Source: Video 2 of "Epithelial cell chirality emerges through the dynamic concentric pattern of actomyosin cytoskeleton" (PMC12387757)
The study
The authors culture isolated human Caco-2 cells (colorectal carcinoma epithelial line) on coated glass, film them live, and ask whether and how single cells show left-right asymmetric behaviour, and what part the cytoskeleton plays.

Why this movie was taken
It is part of the basic description of untreated single cells. Beads (2 µm, carboxylate-modified) were attached to the dorsal (upper) membrane. Single panel, differential interference contrast (DIC), no fluorescence shown; no inhibitor is mentioned. Overlays: a red line with a dot at each end; in a matching figure of the paper, such end points are tracked landmarks of the nucleus (the methods track two nucleoli). Other coloured dots with trails are not explained in the caption; they are probably tracked beads and their paths. The printed clock runs from 0 to 792 min; the exact frame interval for this movie is not stated, and many file frames are repeats. Scale bar 40 µm.

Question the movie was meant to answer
Do beads on the dorsal surface move over time, and if so, how, compared with the nucleus?

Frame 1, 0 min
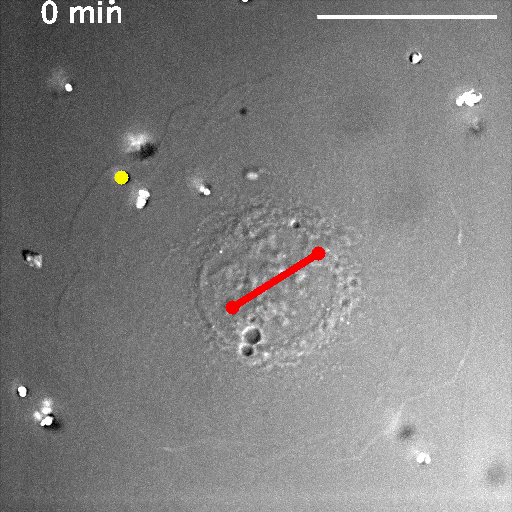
A single Caco-2 cell has spread into a thin, roughly round sheet on the coated glass, with no neighbours in view to give it direction. Its faint margin encloses an area about 90 µm across. The large nucleus lies near the middle, within a collar of granular cytoplasm, probably vesicles and other organelles, while the smooth periphery is too thin to give much DIC contrast. Two rounded bodies at the nuclear border could be vacuoles or lipid droplets.

In spread cells generally, actin assembles near the edge and moves inward, myosin II contracts the network, and adhesions pass the force to the substrate. The cortex can drag membrane-bound particles along, and the cytoskeleton can also turn the nucleus through its links to the nuclear envelope. Because actin filaments are helical, such forces can in principle acquire a consistent handedness.

The beads report dorsal surface movement, and the line joining two nuclear landmarks, probably nucleoli, reports nuclear orientation. Comparing them tests whether surface and nucleus move together. Several beads or clusters lie over the thin cytoplasm between nucleus and margin; others lie beyond it, probably on the glass, and could serve as stationary references. This frame sets the starting positions; it cannot yet show flow or rotation.

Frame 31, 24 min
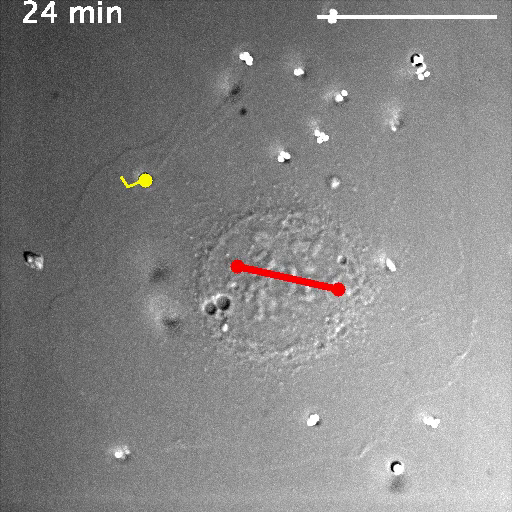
The Caco-2 cell is turning its nucleus about 45° clockwise in this view, roughly 25° in the first 12 min and 20° in the second. The two vacuole-like bodies sweep around the nuclear border by a similar angle and a small vesicle on the opposite side follows, so the nucleus and its granular collar rotate almost as one mass. An untracked bead-like particle just outside the collar also circles about 40° at a nearly constant radius, suggesting that the rotating zone extends beyond the nucleus.

The tracked bead near the margin instead moves about 5 µm, mainly inward, and circles the nucleus by only a few degrees. Inward actin flow probably drags it, while torque from the cytoskeleton turns the centre; DIC cannot identify the motor.

Many bead clusters appear, vanish or relocate between time points, so most are probably unbound and report nothing about the surface. One bead and a piece of debris outside the cell keep their places, so stage drift does not explain the turn.

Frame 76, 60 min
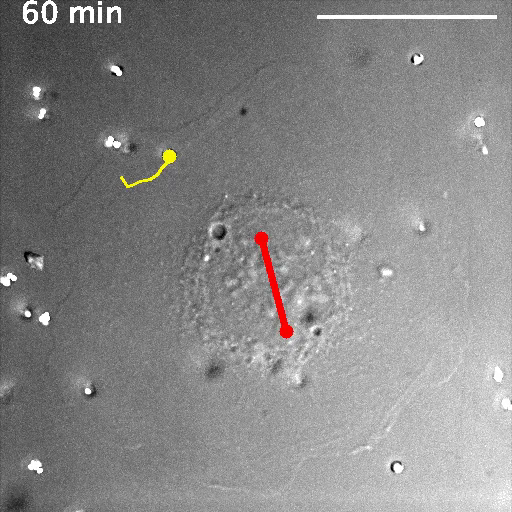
The Caco-2 cell keeps turning its nucleus clockwise, by about 62° at a nearly steady 20° or so per 12 min, so its torque is sustained. The perinuclear vacuoles sweep through a similar angle; two become one larger body, through fusion or overlap.

The tracked dorsal bead now circles the same way: it travels about 7 to 8 µm, slowing at the end, while staying roughly 37 µm from the nuclear centre and turning only about 12 to 16°. Its earlier inward drift has therefore given way to mainly tangential movement. An untracked particle about 24 µm out circles nearly as far as the nucleus, if it is the same particle throughout. The cell is therefore not turning as a rigid disc; its cytoskeleton probably shears between the centre and thin periphery, where adhesions may resist flow.

The particles fixed outside the cell stay in place, so stage drift does not explain this swirl.

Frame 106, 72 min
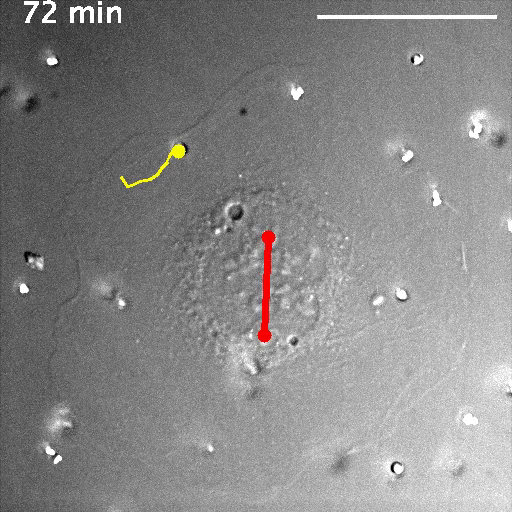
The Caco-2 cell keeps swirling clockwise. Its nucleus turns about 18° in 12 min, close to the earlier rate, and the large perinuclear vacuole and the small vesicle across the nucleus sweep roughly 15 to 20° with it, so nucleus and collar remain coupled. Beads outside the cell stay put.

The tracked dorsal bead creeps another 2 µm or so in the same sense, mainly tangentially, but circles the nucleus by only about 4°. A particle roughly 26 µm from the nuclear centre turns about 13°, if it is the same one in both frames. It covers about 6 µm, similar to the vacuole, so the drop in speed seems to lie in the outermost cytoplasm, which strengthens the shear reading over rigid rotation.

Actomyosin probably drives the swirl while adhesions near the margin hold back the thin periphery. The bead lies close to that margin, although its reduced speed could also reflect loose coupling to the cortex.

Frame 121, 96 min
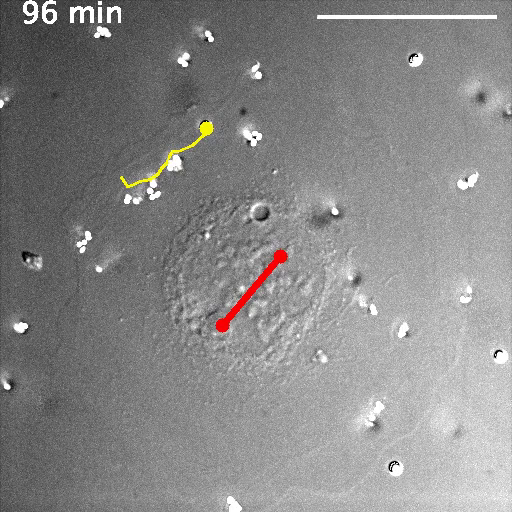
The Caco-2 cell sustains its clockwise swirl, but its thin periphery does not keep pace with its centre. Its nucleus turns about 38°, roughly 20° and then 18° per 12 min, so torque on the nucleus stays almost constant. The granular collar turns about 33° and the large vacuole within it about 29°; that small lag may be slippage, but a shifting nuclear centre could also produce it, so nucleus and collar still look coupled.

The tracked dorsal bead travels about 7 µm in the first 12 min, then little more than 1 µm. It follows the margin and circles the nucleus by roughly 12 to 17°. A particle about 25 µm out, if it is the same one, moves faster in the second half. Traction on the peripheral surface is therefore intermittent, perhaps because bursts of cortical flow drag the bead or its grip on the cortex varies.

Correcting the last note, the bead covers about as much distance overall as that particle (8 µm), so slow peripheral movement is not constant. Angular lag with radius still argues against rigid rotation.

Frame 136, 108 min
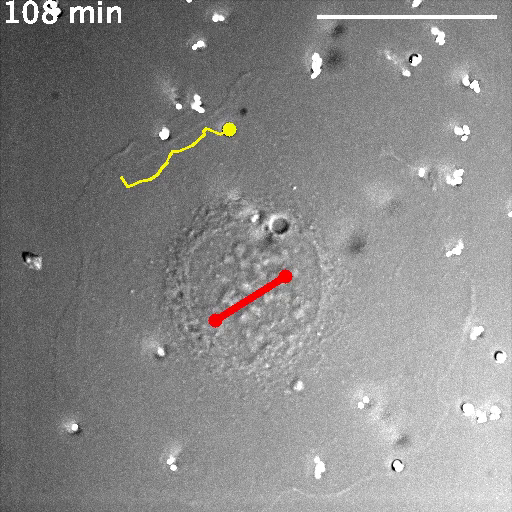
The Caco-2 cell keeps its clockwise swirl going, and traction on its peripheral surface picks up again. The dorsal bead moves about 5 µm after nearly stalling, following a slightly wavy path but ending at almost the same distance from the nucleus, so the surface there is carried around rather than inward. The nucleus turns another 18° or so, barely affected by these stops and starts.

The large vacuole turns about 15 to 19°, close to the nucleus, so nucleus and collar stay coupled. A particle about 25 µm out, if it is the same one, turns roughly 12° while drifting inward, and the bead about 8°. Yet all three cover 5 to 6 µm, so over this interval angular speed falls with radius while linear speed is nearly even. That fits a cortical flow, probably driven by actomyosin, better than a rigid disc or peripheral braking alone. Fixed references outside the cell argue against stage drift.

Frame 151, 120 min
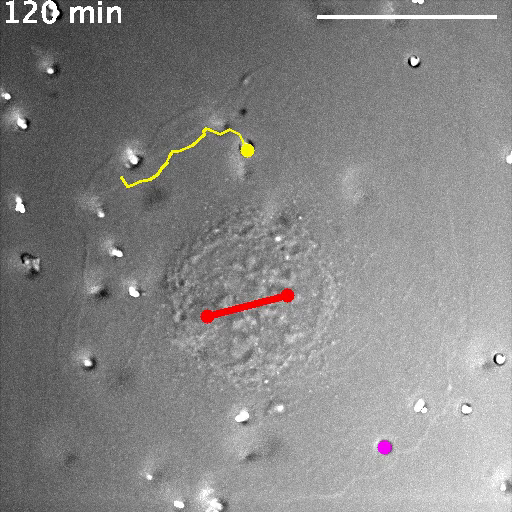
The Caco-2 cell keeps its clockwise swirl, turning its nucleus another 18° or so, but its dorsal surface now flows inward as well as around. The tracked bead travels about 6 µm and its path bends toward the nucleus, ending about 3 µm nearer the nuclear centre while circling it by only about 7°. The small particle about 25 µm out, if it is the same one, turns roughly 9° and also moves inward by 3 to 4 µm. Two neighbouring markers converging suggests a shared inward cortical flow, probably driven by actomyosin, superimposed on the rotation. So the surface is not carried purely around, as it seemed at 108 min; inward and tangential transport vary over time.

The large perinuclear vacuole is no longer visible; it could have discharged, collapsed or left focus, so it can no longer report coupling of the collar. A second tracked point appears just inside the opposite margin, giving a starting position only. Fixed beads outside still exclude stage drift.

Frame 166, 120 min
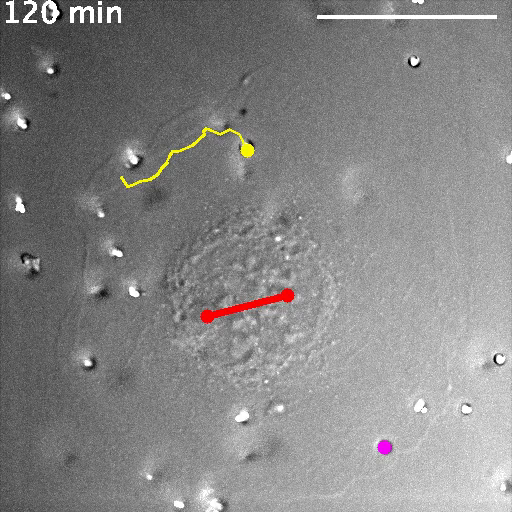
The Caco-2 cell shows no new movement here, because the clock still reads 120 min and this is the same time point repeated. The nuclear landmarks, both tracked points, the granular collar and the cell margin all hold exactly the same positions. The apparent standstill is therefore not a pause in the swirl, and it says nothing about whether the torque on the nucleus or the inward turn of the dorsal bead continues. The next clock step has to test both, and will give the first displacement of the second tracked point on the opposite side of the cell. If that point circles the nucleus in the same sense, the swirl spans the whole dorsal surface rather than one sector of it.

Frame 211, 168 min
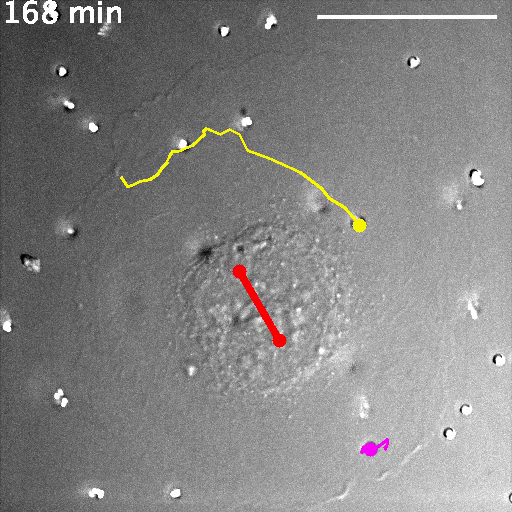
The Caco-2 cell now sweeps its dorsal surface around the nucleus in an inward spiral, faster than at any earlier step. The tracked bead travels about 30 µm in 48 min and circles clockwise by roughly 50°, ending about 6 µm nearer the nuclear centre. It first keeps pace with the nucleus (10 µm, about 17° in 12 min), then slows by half as it nears the granular collar. The nucleus holds 17 to 22° per 12 min, about 75° in all, and a small dark body at its border turns with it, so nucleus and collar stay coupled.

The bead near the opposite margin creeps a net 3 µm or so, about 5 to 7° clockwise and inward, and partly reverses in the last 12 min. Both sides therefore share one handedness but not one speed.

Inward cortical flow with a tangential bias, probably actomyosin-driven, fits this. Because the tracked bead briefly matched the nucleus, the angular lag I described earlier is variable, not a fixed function of radius.

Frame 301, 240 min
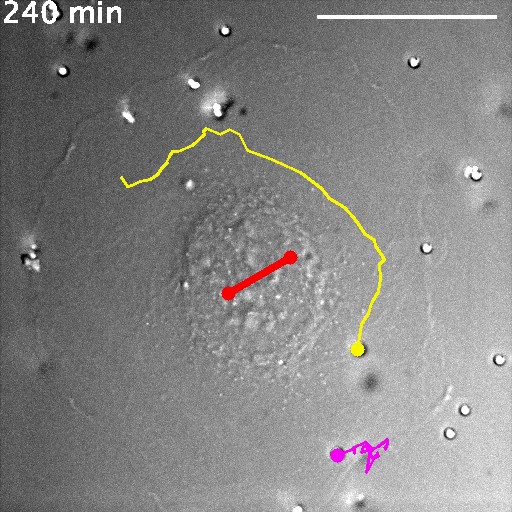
The Caco-2 cell keeps its clockwise swirl, but the dorsal flow is now closer to an orbit than an inward spiral. The tracked bead travels about 30 µm in 72 min and circles the nucleus by roughly 65 to 75°, yet stays about 25 to 28 µm out, beyond the granular collar. Tangential transport therefore dominates here, perhaps because inward flow weakens where thicker cytoplasm begins.

The nucleus turns about 90°, slowing slightly to 13 to 16° per 12 min, so the bead nearly keeps pace. The nucleus and collar also shift several micrometres away from the second bead's side.

That second bead wanders toward the margin and back until 204 min, then moves about 8 µm clockwise, circling 10 to 14° in all. Its sector joins the swirl late, probably through intermittent cortical traction, although loose attachment could explain the wandering. Fixed beads outside still exclude stage drift.

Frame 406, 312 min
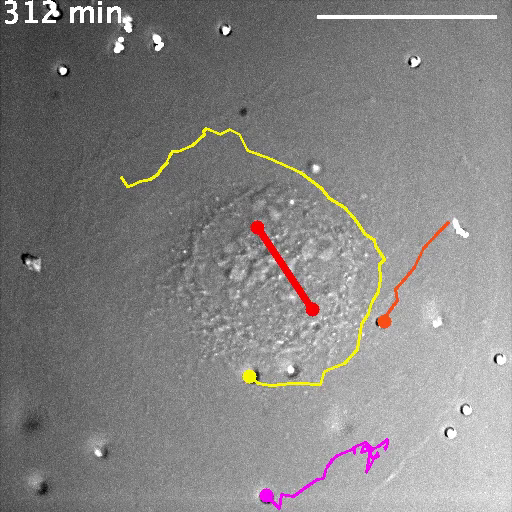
The Caco-2 cell keeps its clockwise swirl and gathers dorsal surface from another sector into the same orbit. A third tracked bead, first followed from about 264 min near the margin, spirals in: in 48 min it goes from about 40 to 25 µm from the nuclear centre (partly because the nucleus shifts toward it) and circles some 38°. It slows from about 9 to 3 µm per 12 min as it nears the collar.

The first bead orbits at that same radius, covering about 28 µm and 60 to 70°. Inward cortical flow, probably actomyosin-driven, therefore seems to weaken at the collar, leaving tangential transport.

The nucleus turns about 86°, unevenly (10 to 18° per 12 min). Its landmarks separate from about 16 to 22 µm, perhaps through nuclear spreading or tilt.

The second bead is now carried clockwise persistently, about 18 µm net, but outward, so inward transport is not universal, although handedness is shared.

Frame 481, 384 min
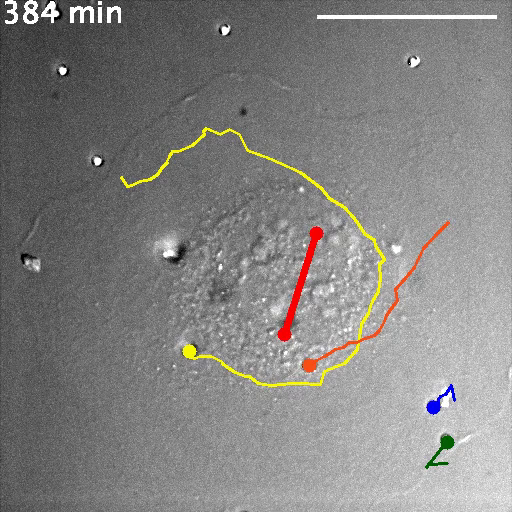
The Caco-2 cell keeps its clockwise swirl while its margin spreads and its centre slows. The nucleus turns about 51° in 72 min, 7 to 10° per 12 min, roughly half its early rate. Either the torque has weakened or resistance has grown; DIC cannot separate them.

On the side opposite the first bead's start, the margin now reaches just over 50 µm from the nuclear centre, against about 40 µm at the start. At least one bead that had rested beyond the margin for hours, probably on the glass, starts to move only once the margin crosses it, at about 324 to 336 min, then creeps inward and clockwise. A second, probably also overtaken, moves inward and then reverses. The spreading cell probably picks such beads up onto its surface, although DIC does not show whether they lie above or below the thin sheet.

Nearer the centre, the first bead drops to 1 to 2 µm per 12 min, circling some 40°, while the third circles about 55°. It ends 18 µm out, on the granular collar, which has itself widened to about 23 µm. So, correcting my earlier notes, the collar does not generally bar inward flow.

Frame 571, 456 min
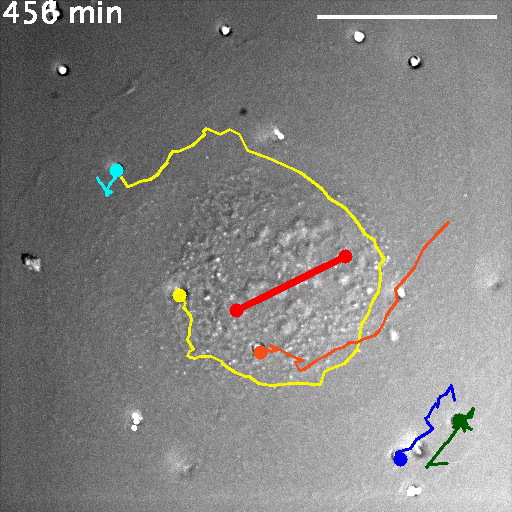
The Caco-2 cell keeps its clockwise swirl, but the centre goes on losing speed: the nucleus turns about 46° in 72 min, easing from 9° to 6° per 12 min, less than a third of its early rate. Its landmarks separate further, from about 24 to 27 µm, while the granular collar widens to about 25 µm, so the nucleus and the cytoplasm around it are probably flattening as the cell spreads.

The dorsal surface lags. The first bead circles some 25°, drifts slightly inward, then nearly stalls in the last 12 min; the third circles about 30° despite brief backtracking.

A bead that had lain still just beyond the margin, close to where the first began, moves only as the margin reaches it, at about 396 min. It then follows a similar course 6.5 h later, inward and then clockwise, so that sector's flow probably keeps its direction.

The opposite sector is less orderly: one bead moves about 14 µm clockwise but outward, while its neighbour jumps 9 µm anticlockwise, then jitters. Correcting my 312 min note, handedness is not shared by every bead, though loose attachment could explain this exception.

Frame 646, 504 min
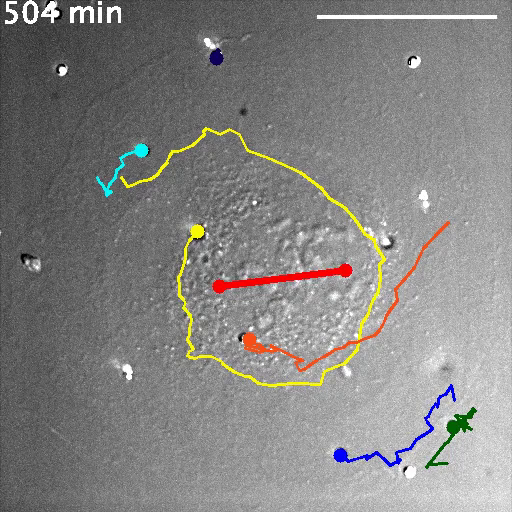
The Caco-2 cell keeps its clockwise swirl, but part of its dorsal surface now outruns its nucleus. The nucleus turns only about 19° in 48 min, a steady 5° or so per 12 min. The first bead recovers from its near-stall, travels about 15 µm and circles roughly 35°, moving some 3 µm inward. Cortical flow, probably actomyosin-driven, therefore persists locally and cannot simply be surface dragged along by the nucleus; weaker coupling or greater resistance could explain the slow centre. The third bead lags, shuttling back and forth for a net 3 to 4 µm and only a few degrees.

Near the margin, the bead retracing the first one's course gains about 9° clockwise. In the opposite sector, the bead that drifted outward turns inward while circling about 14°; its neighbour still jitters.

The cell also seems to pick up another bead. It had stayed fixed beyond the margin for five hours, until 468 min, then moves about 6 µm, mainly inward, as the faint margin reaches it. That repeats what other resting beads did, so a still bead serves as a glass reference only until the spreading cell arrives; others remain fixed.

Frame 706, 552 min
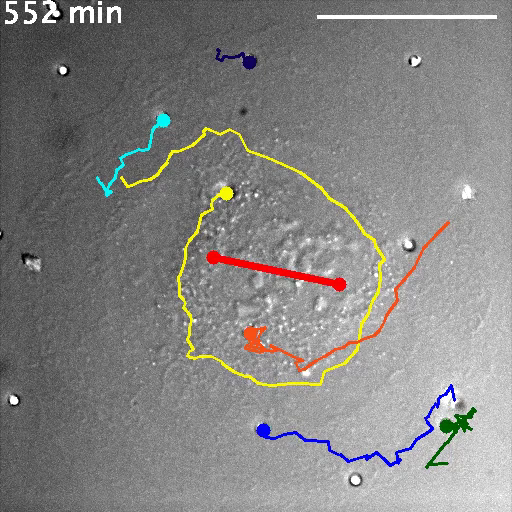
The Caco-2 cell's slow centre now trails its dorsal surface in two separate sectors. The nucleus turns about 19° clockwise in 48 min, holding 4 to 5° per 12 min, so its long slowdown has levelled off. The first bead again outruns it, circling about 28° at nearly constant radius. Beyond the collar, the bead that recently turned inward travels about 18 µm, circles some 23° and comes 6 µm nearer the nucleus.

Cortical flow, probably actomyosin-driven, can therefore exceed nuclear rotation even far out, so, correcting my early notes, the periphery is not simply a braked zone. Summed over the movie, however, the first bead has made about one circuit and the nucleus about 1.6.

Two beads at the opposite margin also circle clockwise, by about 9 to 11°. The third bead, though closest to the nucleus, only shuttles and returns, perhaps through loose attachment or weak local flow.

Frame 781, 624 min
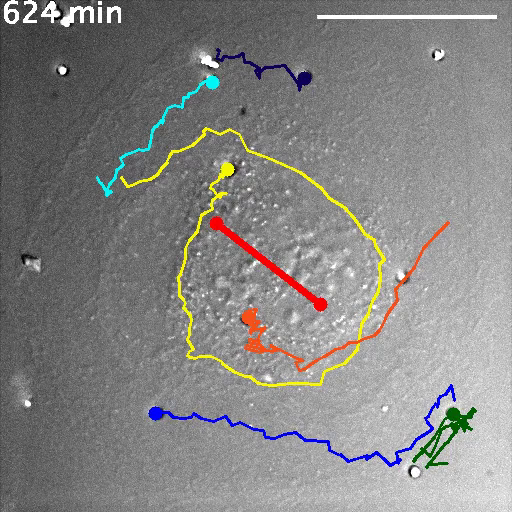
The Caco-2 cell now carries much of its outer dorsal surface around clockwise together, while the beads nearest the centre lag. The nucleus turns about 26° in 72 min, still 3 to 5° per 12 min, so its slow phase persists. The cytoplasm has loosened from its early compact collar: fine granules now extend well past 30 µm from the nucleus, and faint concentric ridges run around it about 33 µm out. These could be circumferential actomyosin bundles or folds of the thinning surface; DIC cannot tell.

The fastest bead, in the outer cytoplasm, travels about 24 µm and circles 32 to 35°, ending some 6 µm farther from the nucleus. Two beads near the opposite margin circle about 18 to 20°. Wide-ranging cortical flow, probably actomyosin-driven, thus still exceeds the nuclear turn in one sector.

The first bead, which had outrun the nucleus, briefly backtracks and gains only 7 to 10°, moving outward; its lead was temporary. The third bead creeps inward without circling, so even the surface close to the nucleus need not follow it, unless this bead is loosely held. The long-jittering bead runs about 11 µm clockwise, then returns, which suggests intermittent grip or an elastic tether.

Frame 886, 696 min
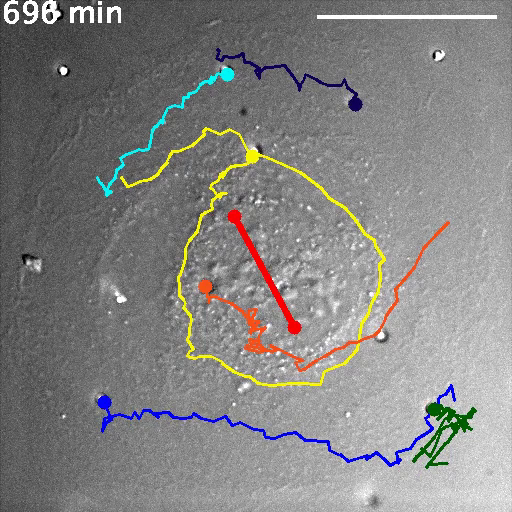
The Caco-2 cell keeps its slow clockwise swirl, and the surface nearest the nucleus rejoins it. The nucleus turns about 24° in 72 min, still near 4° per 12 min. The third bead, 13 µm from the nuclear centre, is nearly still until 648 min, leaps 7 to 8 µm in 12 min, rests again, then advances once more, circling about 55°. So, correcting my last note, its lag was temporary; its bursts suggest intermittent grip on a moving cortex, though a local flow pulse is possible.

An untracked bead about 30 µm out circles some 23° at constant radius, matching the nucleus. The first bead resumes, circling about 17° and moving outward to cross its own early path, so it has closed a loop.

The fast outer bead slows to about 12 µm net and moves outward, then turns sharply clockwise. At the opposite margin, the leading bead circles about 17° but the trailing one only 7°. Probable actomyosin flow thus keeps its handedness while its speed varies locally. Fixed references still exclude stage drift.

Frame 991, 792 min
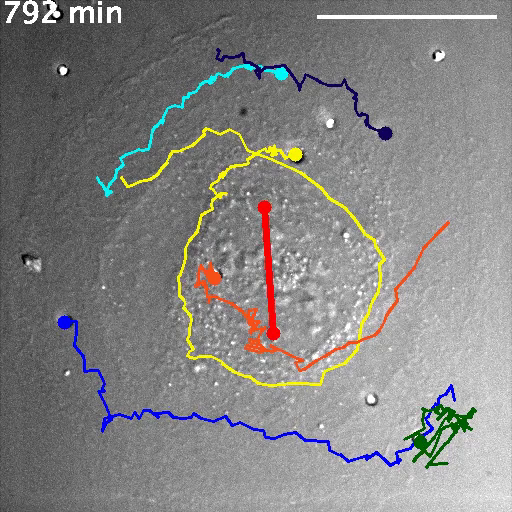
The Caco-2 cell ends the movie still swirling clockwise, with its thin outer surface moving almost in step with its nucleus. The nucleus turns about 24° in 96 min, near 3° per 12 min, roughly one-sixth of its early rate. The far outer bead, 46 µm out, travels some 20 µm and circles about 25° at nearly constant radius, while an untracked bead between collar and margin turns about 23° but drifts outward. The opposite-margin beads circle 12 to 14°, the trailing one reaching its leader's old course.

The first bead circles about 19°, in two advances separated by a near-stall of about 48 min. The third relapses into shuttling and nets only about 6°. The jittering bead steps some 8 µm clockwise and mostly keeps that gain, so its grip may have changed.

Over the movie, the nucleus makes about 1.8 turns and the first bead about 1.2. Dorsal surface and nucleus therefore share a handedness without rigid coupling, consistent with chiral actomyosin flow, although DIC cannot identify the motor. Beads fixed outside still exclude stage drift.

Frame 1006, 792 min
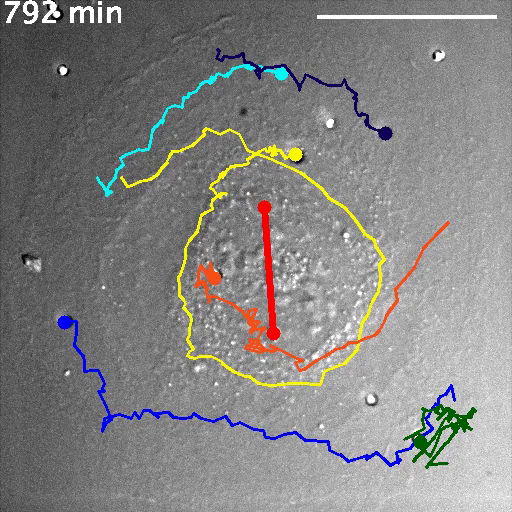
The Caco-2 cell shows no new movement, because the clock still reads 792 min and this is the same time point repeated. The nuclear landmarks, every tracked bead and the granular cytoplasm hold their positions, so the standstill does not mean that the swirl has stopped; the last real steps still showed the nucleus and much of the dorsal surface turning clockwise.

One qualification to my last note: the shared direction comes from a single cell, and the jittering bead followed it only intermittently. A lasting swirl could also arise if an actomyosin flow broke symmetry by chance and then sustained itself. Showing that its handedness is built in, for example through helical actin filaments, would require the same direction in many isolated cells, and showing what drives it would require perturbing actin or myosin.

